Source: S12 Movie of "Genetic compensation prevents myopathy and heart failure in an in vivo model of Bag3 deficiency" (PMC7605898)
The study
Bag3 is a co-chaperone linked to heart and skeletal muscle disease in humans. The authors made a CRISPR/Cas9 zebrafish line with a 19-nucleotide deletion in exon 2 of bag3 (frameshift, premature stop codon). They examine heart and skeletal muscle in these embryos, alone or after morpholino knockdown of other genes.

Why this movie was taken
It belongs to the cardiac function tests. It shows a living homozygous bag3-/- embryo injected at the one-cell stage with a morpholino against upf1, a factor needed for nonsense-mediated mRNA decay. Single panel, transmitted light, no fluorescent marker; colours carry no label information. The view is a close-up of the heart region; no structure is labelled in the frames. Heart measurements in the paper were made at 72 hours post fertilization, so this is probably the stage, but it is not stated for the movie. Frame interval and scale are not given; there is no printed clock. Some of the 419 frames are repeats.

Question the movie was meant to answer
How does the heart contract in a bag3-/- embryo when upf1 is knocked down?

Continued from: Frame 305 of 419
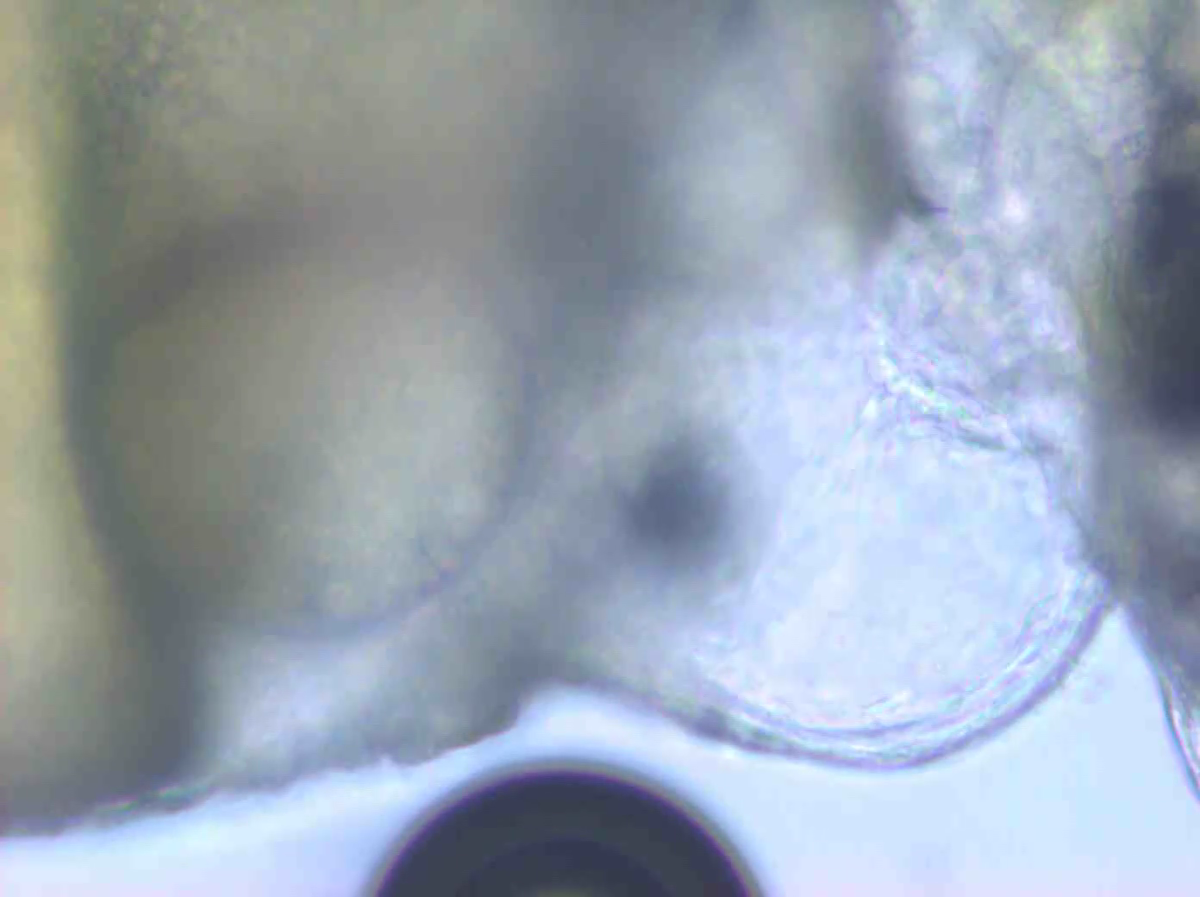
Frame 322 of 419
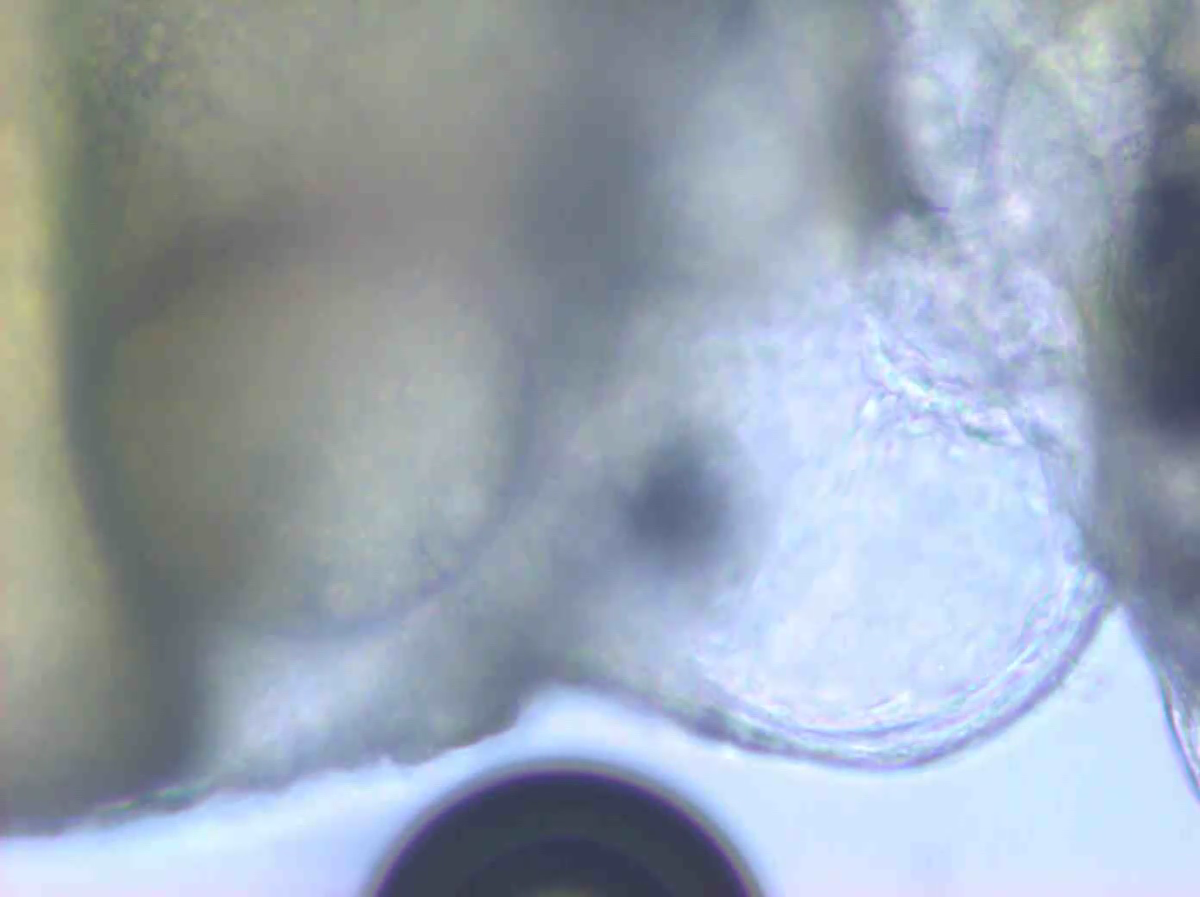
The granular chamber's retreat fades out. Its slanting margin keeps nearly the same position, while the tissue inside regroups and the folds along the edge become more finely beaded over several small, similar steps. The same slow settling ended the earlier beats, so even this minor movement recurs.

With the margin already drawn up, the inner ventricular wall may be packing or twisting as the last fibres shorten. It may instead be relaxing in place while the thin-walled chamber below, probably the atrium, finishes filling and presses on it. The rounded outlines inside the chamber shift and blur as this happens. Blood cells being displaced would do that, but so would wall cells turning out of focus, so this is no sign of ejection.

The thin wall around the clear space stays smooth, so its next wrinkling phase has not yet begun.

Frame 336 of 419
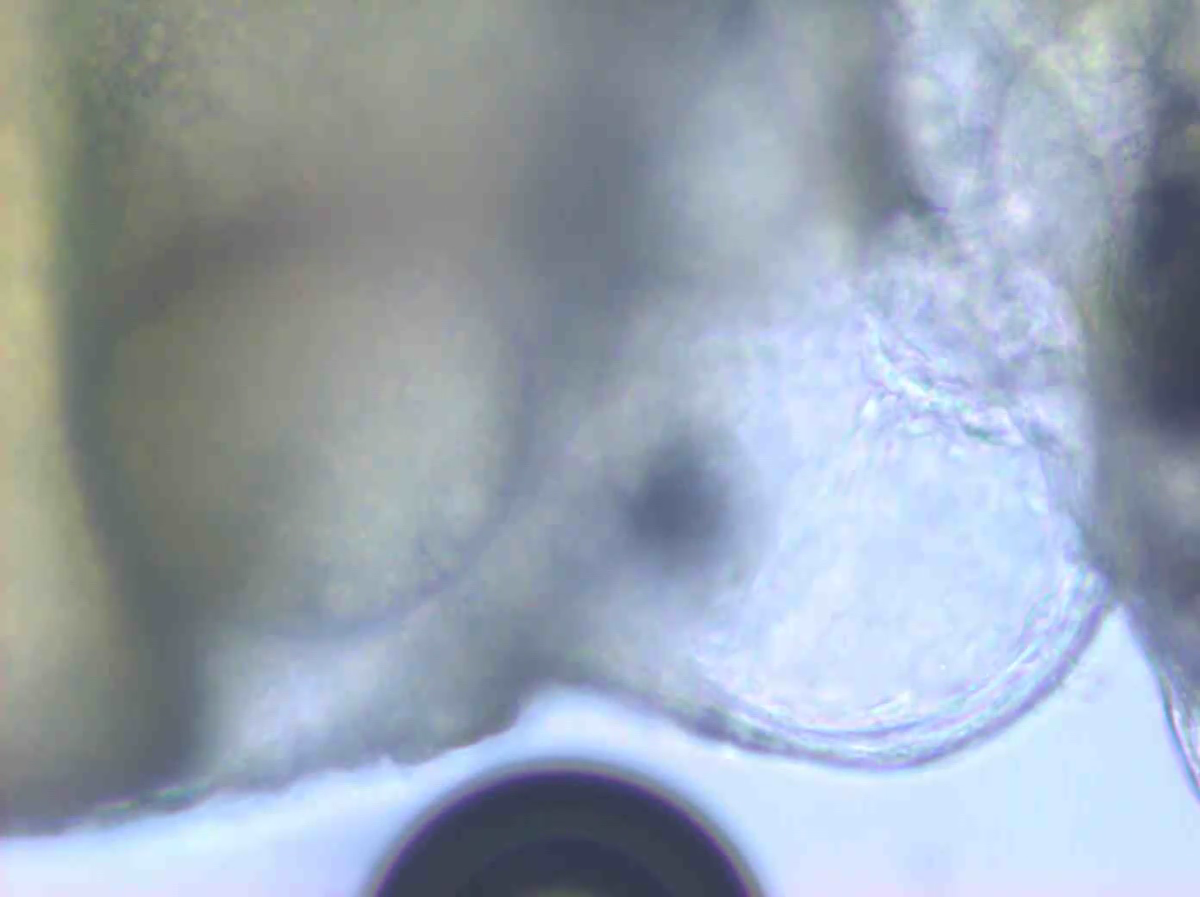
The heart is almost still. The granular chamber keeps the drawn-up, slanting margin with its beaded folds, changing only by a slight regrouping of its texture, and the thin wall around the clear space stays smooth.

The granular chamber reached the same posture late in each earlier beat, just before the thin wall contracted. This is therefore probably the end of the resting phase: the thin-walled chamber, probably the atrium, is at its largest, and the ventricle waits for the blood that atrial contraction will push in. The slight drift shows that the heart is not frozen, while repeated frames exaggerate the pause.

The hold shows neither sustained contraction nor impaired relaxation in this bag3-/- embryo with upf1 knocked down. Whether the granular margin next swings back along the yolk will show if this chamber can still lengthen.

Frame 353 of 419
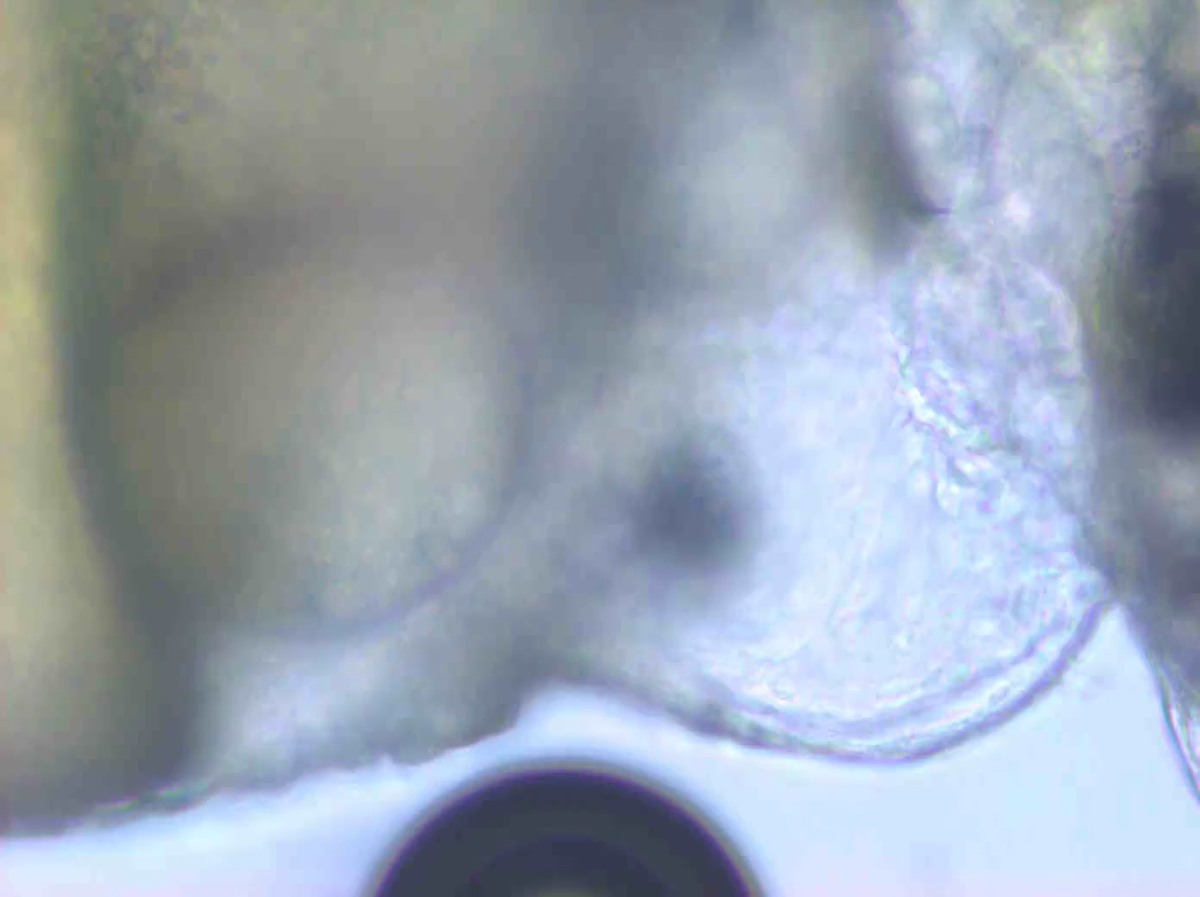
The granular chamber can still lengthen: its margin, drawn up and slanting through the last hold, swings steep along the yolk at the end of this interval, probably as it fills. The thin wall moves first. Its head-side contour shifts toward the yolk and becomes beaded while the granular margin stays nearly in place, with only its folds changing. In the next recorded posture the margin has swung, folds spread across the clear space, and the inner ventral contours partly separate from the body wall, which is drawn in slightly.

The thin wall has now led the swing in every beat seen so far. That fits atrial cardiomyocytes contracting first and pushing blood into a relaxed ventricle, which in zebrafish larvae depends largely on this push for filling (PMC8771564). A slack lining tugged early cannot be fully excluded.

The same phase came about 95 frames ago, so the atrioventricular order and rhythm persist despite bag3 loss and upf1 knockdown, while ejection is still unmeasured.

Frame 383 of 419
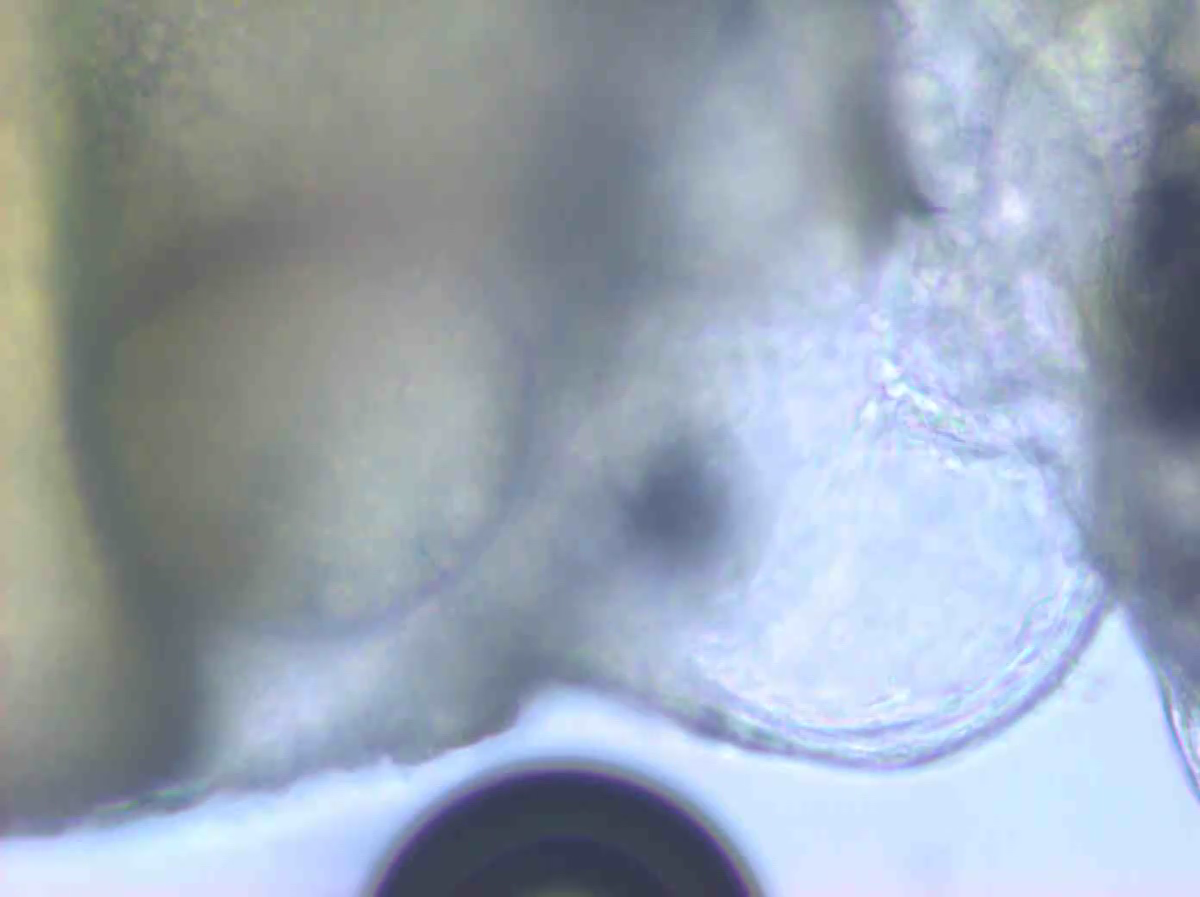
The granular chamber, probably the ventricle, retracts again through almost its whole path, so it had lengthened enough to shorten once more. Its steep margin beside the yolk draws dorsally into a folded band, then packs into a compact lobe with the dark cleft, and finally flattens. The first two steps are the largest, and the later ones are smaller. The yolk-side margin travels far while the head-side corner stays nearly fixed, as expected if sarcomeres shorten the wall against an anchored end.

The fast start is probably ventricular contraction itself. The slower remainder could be its tail, or passive displacement as the thin-walled chamber fills.

The folds across the clear space largely vanish with the first retraction, and its inner ventral contours settle smoothly along the body wall as that wall moves back outward. This fits the relaxed atrium refilling, helped by the ventricle pulling its wall taut.

This fifth retraction follows the same order as the others, so the beat is repeatable despite bag3 loss and upf1 knockdown, but no blood cells can be followed out to show ejection.

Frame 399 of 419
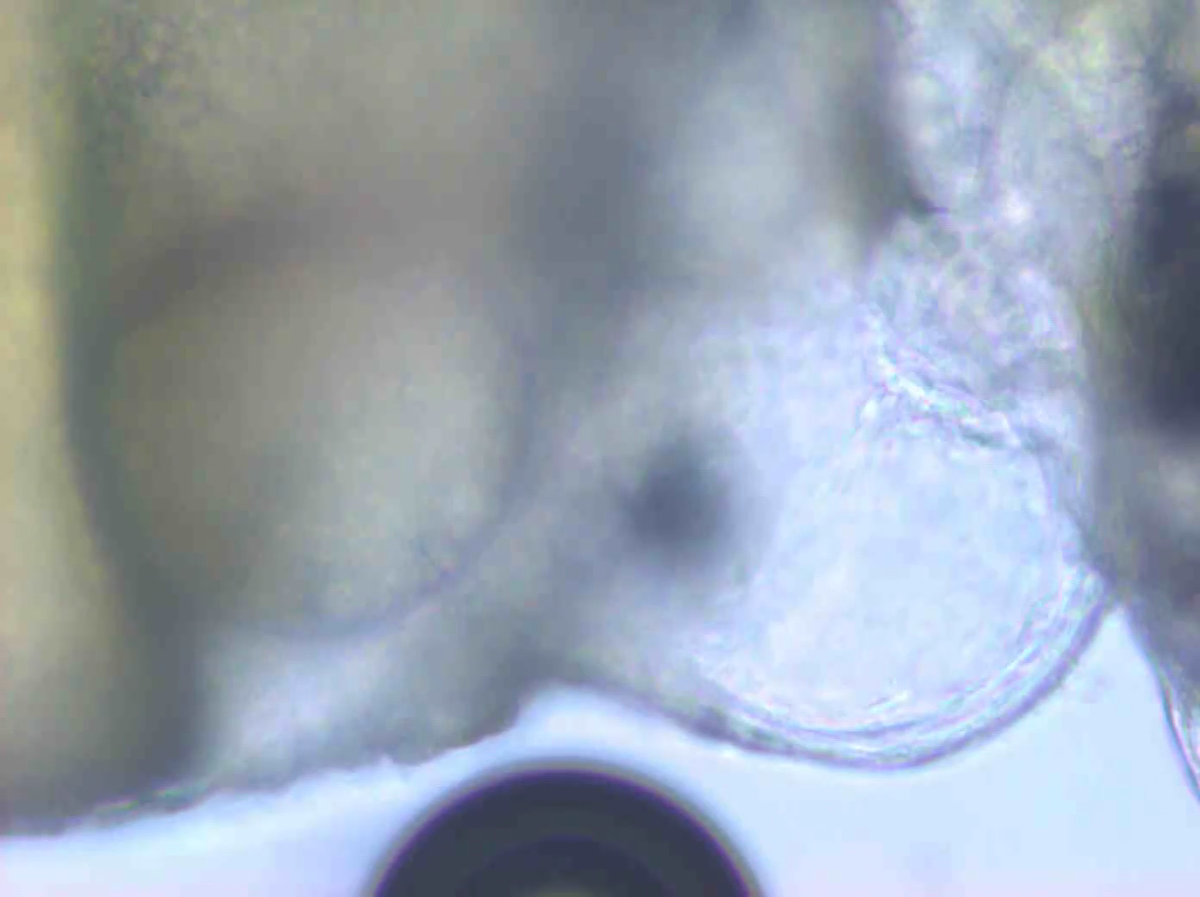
The granular chamber continues its slow late movement, as in earlier beats. In two small steps the tissue inside regroups, the folded ventral margin rises only a little and becomes more coarsely crinkled, and the chamber's head-side edge shifts slightly toward the head.

Pure shortening should draw every edge inward, so an edge that moves outward suggests that the whole chamber is being pushed or turned. The thin-walled chamber filling below it would do that, as would twisting of the wall or contents moving inside. Rounded, cell-sized outlines become clear again, as they did at this point in the last beat. If they are blood cells, the ventricle still holds some after its main contraction, but they could equally be cardiomyocytes rounding up in the compacted wall. No cells can be followed out toward the gills.

The thin wall around the clear space stays smooth, so its next wrinkling has not begun.

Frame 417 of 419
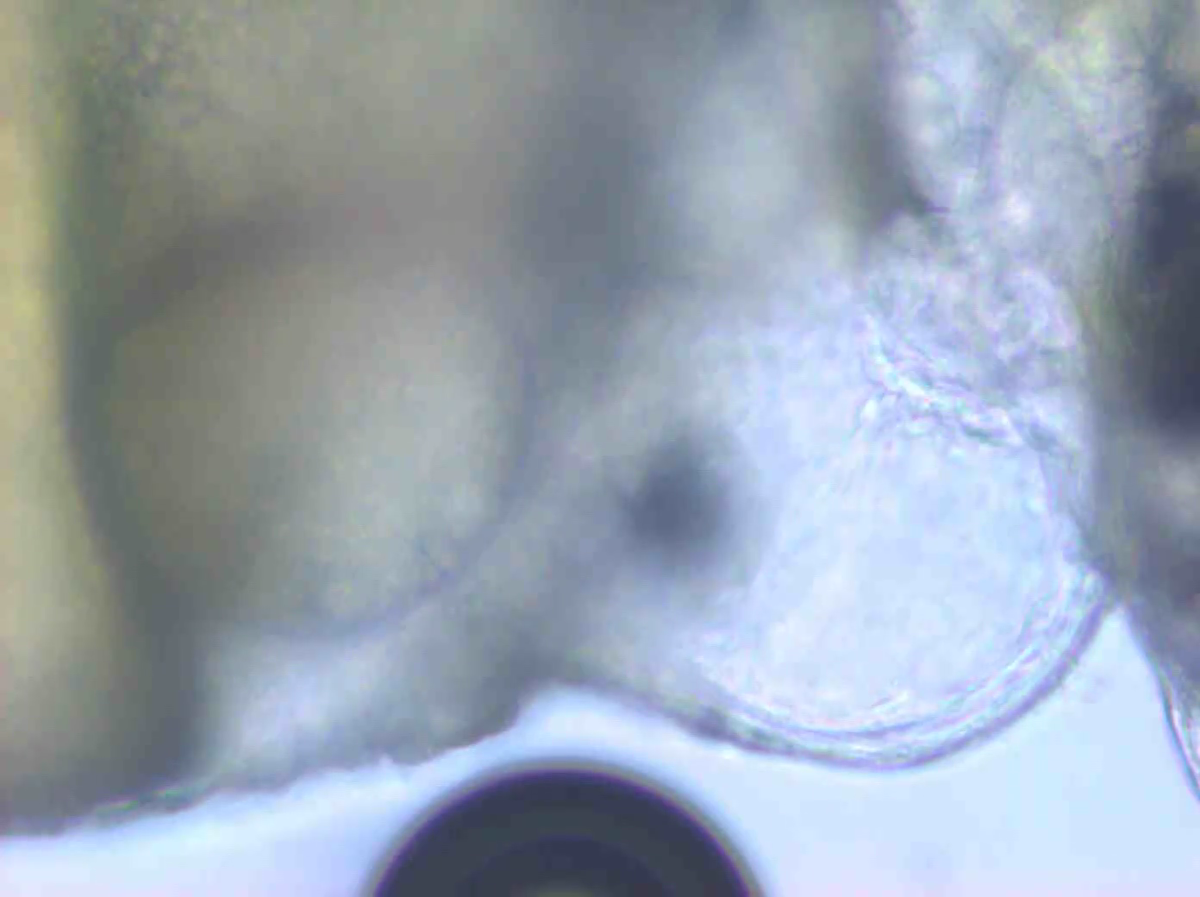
The granular chamber makes one last small rearrangement near its shortest posture. The tissue inside regroups in a single visible step, the rounded outlines blur, and the marginal folds become more beaded while the margin itself hardly moves. The previous beat settled in the same way about 90 frames ago. The inner wall may be packing, blood cells may be shifting, or the filling chamber below may be nudging this one, and the picture cannot tell these apart.

The clear space stays smooth, so the movie ends before its next wrinkling. Over the whole movie, this bag3-/- embryo with upf1 knocked down keeps a repeatable order: the thin-walled chamber, probably the atrium, contracts, the granular ventricle lengthens and then shortens, and a long slow phase follows. This argues against standstill. Without traceable blood flow, a known frame rate or control embryos in view, it cannot show whether pumping is normal, or whether nonsense-mediated decay was protecting the heart.

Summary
The embryonic zebrafish heart pumps by alternating contraction: the atrium fills the ventricle, which then ejects toward the gills. Here two regions alternate. A clear, thin-walled dome, probably the atrium, collapses in beaded folds while the granular chamber above it, probably the ventricle, swings ventrally along the yolk (frames 70, 156, 250; folds still present at 353). The granular chamber reaches furthest one step later (78, 164, 258, 353), then retracts quickly into a lobe with a dark cleft (94, 180, 274, 369) as the clear dome smooths. A long, decelerating phase follows, in which the granular margin creeps dorsally to a plateau (for example 102–148). This may be the tail of ventricular contraction, slow filling of the atrium pressing on it, or both.

The movie opens at the lobe posture and shows four collapses of the thin wall. Matching postures recur 86 to 95 frames apart. Each picture is repeated for about eight frames, which explains the stepwise pauses. The body wall is drawn in by about 2% of the clear space's depth at each collapse and returns afterwards.

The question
The movie answers the question partly. In this bag3-/- embryo injected with upf1 morpholino, the heart contracts rhythmically and in an apparently normal atrioventricular order, and the granular chamber both lengthens and shortens. Frames 242–274 and 337–399 show this best.

It does not show whether contraction strength or output is normal. In the paper's movie of a bag3-/- embryo without morpholino, reddish blood visibly passes back and forth between the chambers; no such blood mass is visible here, though lighting and view differ. The cycle there lasts about 45 frames, against about 92 here. If both files play at the same rate, which is not stated, this heart beats about half as fast. One embryo cannot assign such a difference to bag3 or upf1: upf1 mutants are embryonic lethal by themselves, and whether compensation needs Upf1 at all is disputed (PMC10300044). Upf1 knockdown in wild types is the needed cardiac control.

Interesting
1. The clear region probably contains both atrial lumen and pericardial fluid. The thin contour collapses with the beat, yet clear space remains outside it, toward the head and at the body wall (frames 70, 250 and 353). How much is edema is uncertain. A myocardial reporter (myl7:GFP), or fluorescent dextran in the circulation, would separate lumen from pericardium; sibling controls would test a link to genotype.

2. The thin wall moves one picture before the granular margin swings, in all four beats (frames 62, 148, 242 and 337). This fits atrial contraction ahead of the ventricle, and a passively dragged lining would not be expected to lead. My confidence in the order is fairly high, in the chamber names moderate. High-speed calcium imaging in cardiomyocytes would show which wall is excited, and when.

3. About two thirds of the cycle is a slow, decelerating drift, with rounded outlines inside the granular chamber that become clear and then blur (frames 298–322 and 399–417). In zebrafish larvae ventricular filling depends largely on atrial contraction (PMC8771564), so this may be a resting phase with the ventricle small. The outlines could be blood left after contraction or cardiomyocytes bulging in a compacted wall. A gata1:dsRed line with a myocardial label, filmed fast, would distinguish them.

